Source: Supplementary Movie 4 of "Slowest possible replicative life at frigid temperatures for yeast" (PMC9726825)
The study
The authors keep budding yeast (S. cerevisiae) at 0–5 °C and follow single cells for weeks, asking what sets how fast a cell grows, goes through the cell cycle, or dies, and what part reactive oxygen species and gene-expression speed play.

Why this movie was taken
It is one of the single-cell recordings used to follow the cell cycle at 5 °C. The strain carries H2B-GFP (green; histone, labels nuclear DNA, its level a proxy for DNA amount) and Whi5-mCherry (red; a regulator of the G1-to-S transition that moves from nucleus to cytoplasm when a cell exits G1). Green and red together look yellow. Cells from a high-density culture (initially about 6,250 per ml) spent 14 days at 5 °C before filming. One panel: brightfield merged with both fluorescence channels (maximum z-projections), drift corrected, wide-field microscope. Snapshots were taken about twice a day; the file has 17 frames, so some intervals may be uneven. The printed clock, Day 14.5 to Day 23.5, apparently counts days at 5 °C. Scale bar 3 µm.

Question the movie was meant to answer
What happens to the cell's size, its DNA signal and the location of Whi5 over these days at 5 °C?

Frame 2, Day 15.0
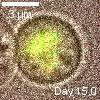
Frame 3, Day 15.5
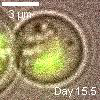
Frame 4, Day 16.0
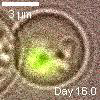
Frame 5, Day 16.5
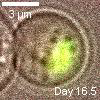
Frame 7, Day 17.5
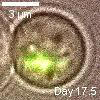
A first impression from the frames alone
Growth is uncoupled from Start: the cell enlarges for about 8.5 days with Whi5 nuclear and no bud. Seen: from Day 15.0 to Day 23.5 Whi5-mCherry overlaps one connected H2B-GFP mass in every frame. No bud or second nucleus appears, and mean width rises from about 5.6 to 6.6 µm (5.2 µm at Day 14.5). For a sphere that is roughly a doubling in volume from the first frame. Known: budding yeast usually passes Start once it has grown enough, and Whi5 leaves the nucleus then. Inference: at 5 °C this cell makes mass but does not accumulate enough Cln-Cdk1 activity to clear Whi5, so cold seems to slow the commitment switch more than it slows growth. By earlier comparison, the cell in Supplementary Movie 3 budded twice within days under the same conditions, so the arrest is a property of the cell and not an absolute block by cold.

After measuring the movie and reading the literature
Cold yeast cell grows without starting division
One yeast cell at 5 °C nearly doubled in volume over nine days without budding and kept the division brake Whi5 in its nucleus from the second snapshot on, as the source paper itself plots; most of the growth came early, and the cell had not clearly outgrown the usual budding size for this cold.

Not testable first: causes were not in the movie, no second non-budding 5 °C cell carries Whi5 in the five other movies, and width cannot separate mass from swelling.

The observation holds for 1 of 1 cell. Fitting the wall edge, it widens from 5.28 µm at Day 14.5 to 6.59 µm at Day 23.5, a 1.94-fold rise in sphere-equivalent volume, or 1.62-fold from Day 15.0. Three edge definitions all show a rise. Red and green overlap in all 16 frames from Day 15.0 (correlation 0.94–0.99), with one H2B mass and no visible bud. The same measure applied to Movie 3 finds Whi5 out of the nucleus at Day 16.0, when a bud is visible.

Two details change the picture. First, at Day 14.5 Whi5 is not nuclear, and the touching neighbour also looks green without clear nuclear red. The simplest inference is that the pair had just divided. Second, growth is not steady. Cross-section rises 2.74 µm² per day until Day 18 and 0.28 afterwards; without the last frame the late rate cannot be told from zero. Movie 3's fitted width, though uncertain, shows no such plateau, so I do not generalise it.

This weakens the phrase 'growth is uncoupled from Start'. The final cross-section is 34.1 µm², while high-density cells at 5 °C bud at 35.8 µm² on average. Cells of its size often do bud, so the long G1 is real, but mass accumulation running ahead of the switch is not shown. Low Cln-Cdk1 activity is plausible and unmeasured. The contrast with Movie 3 does support the narrower point that cold is not an absolute block.

The source paper reports the core finding. Its text says this cell grows in G1 without duplicating, and Fig. 4b plots its nuclear Whi5, low first point included. Supplementary Fig. 24 covers more cells and also shows non-replicating cells that are not in G1. Supplementary Fig. 19 reports that enlargement slows as cells age. The authors attribute long G1 to ROS and report that deleting WHI5 lets more cells divide without changing ROS; a reviewer disputed causality. Growth in G1 arrest, and its later slowing, are known in warm, genetically arrested yeast.

Verdict: confirmed in one cell, interpretation partly supported, already in the source paper. What is left is one cell's size curve, of low interest.

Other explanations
1. Growth falls off, so the cell stays near the usual cold budding size and size is not running ahead of Start. About 40% as a contributor; overlaps with the main reading. For: about tenfold slowdown and final 34.1 µm². Against: cells of about 35 µm² often do bud (Fig. 3c), so size alone does not decide it.
2. Passive swelling or vacuole growth rather than mass. About 20%, untested: width does not report dry mass.
3. A hidden bud or a brief Whi5 exit between snapshots. Under 10%. Against: in Movie 3 Whi5 is out of the nucleus in at least two consecutive snapshots per division.
4. Focus or edge artefact. Under 5%. Against: three edge definitions agree. The small late rise is weaker and depends partly on the last frame.
5. Red is green bleed-through. Under 3%. Against: Day 14.5 is bright green with almost no nuclear red.

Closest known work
PMC9726825 (source; passages read): nearest; the same cell and the same conclusion, with ROS as the proposed cause, plus group-level slowing of growth with age. Left as new: only this cell's own size curve.
PMC6386581 (passages read): growth continues during a cdc28 G1 arrest, with Whi5-tdTomato used to follow Start. Differs: genetic arrest at 37 °C, far larger cells, hours.
PMC10130656 (passages read): growth is attenuated and size plateaus in prolonged arrests, including G1. Differs: mutants or pheromone, warm, hours, population means.
PMC3658268 (abstract and passages): daughters arrest in G1 in low metal, relieved by deleting WHI5. Differs: metal limitation.
PMC5496861 (abstract only): stress-induced Cip1 inhibits Cln3-Cdk1 and Whi5 phosphorylation; a possible mechanism, untested here.

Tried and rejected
Automatic circle fits to Movie 2 jumped between focus rings (8.3 to 12.7 µm, not monotonic) and gave no growth rate. So the front-loaded growth has no second-cell test. Movie 3 fits are uncertain where neighbours touch, and the last two frames are refocused and mis-fitted, so no growth rate or exact budding size was taken. Its fitted width rises to Day 21.5 without a plateau, so if taken at face value it speaks against a general plateau. Movies 5 and 6 were judged by eye only. Whi5 dilution was not measured: frames are contrast-scaled projections merged with brightfield, with some saturated pixels.

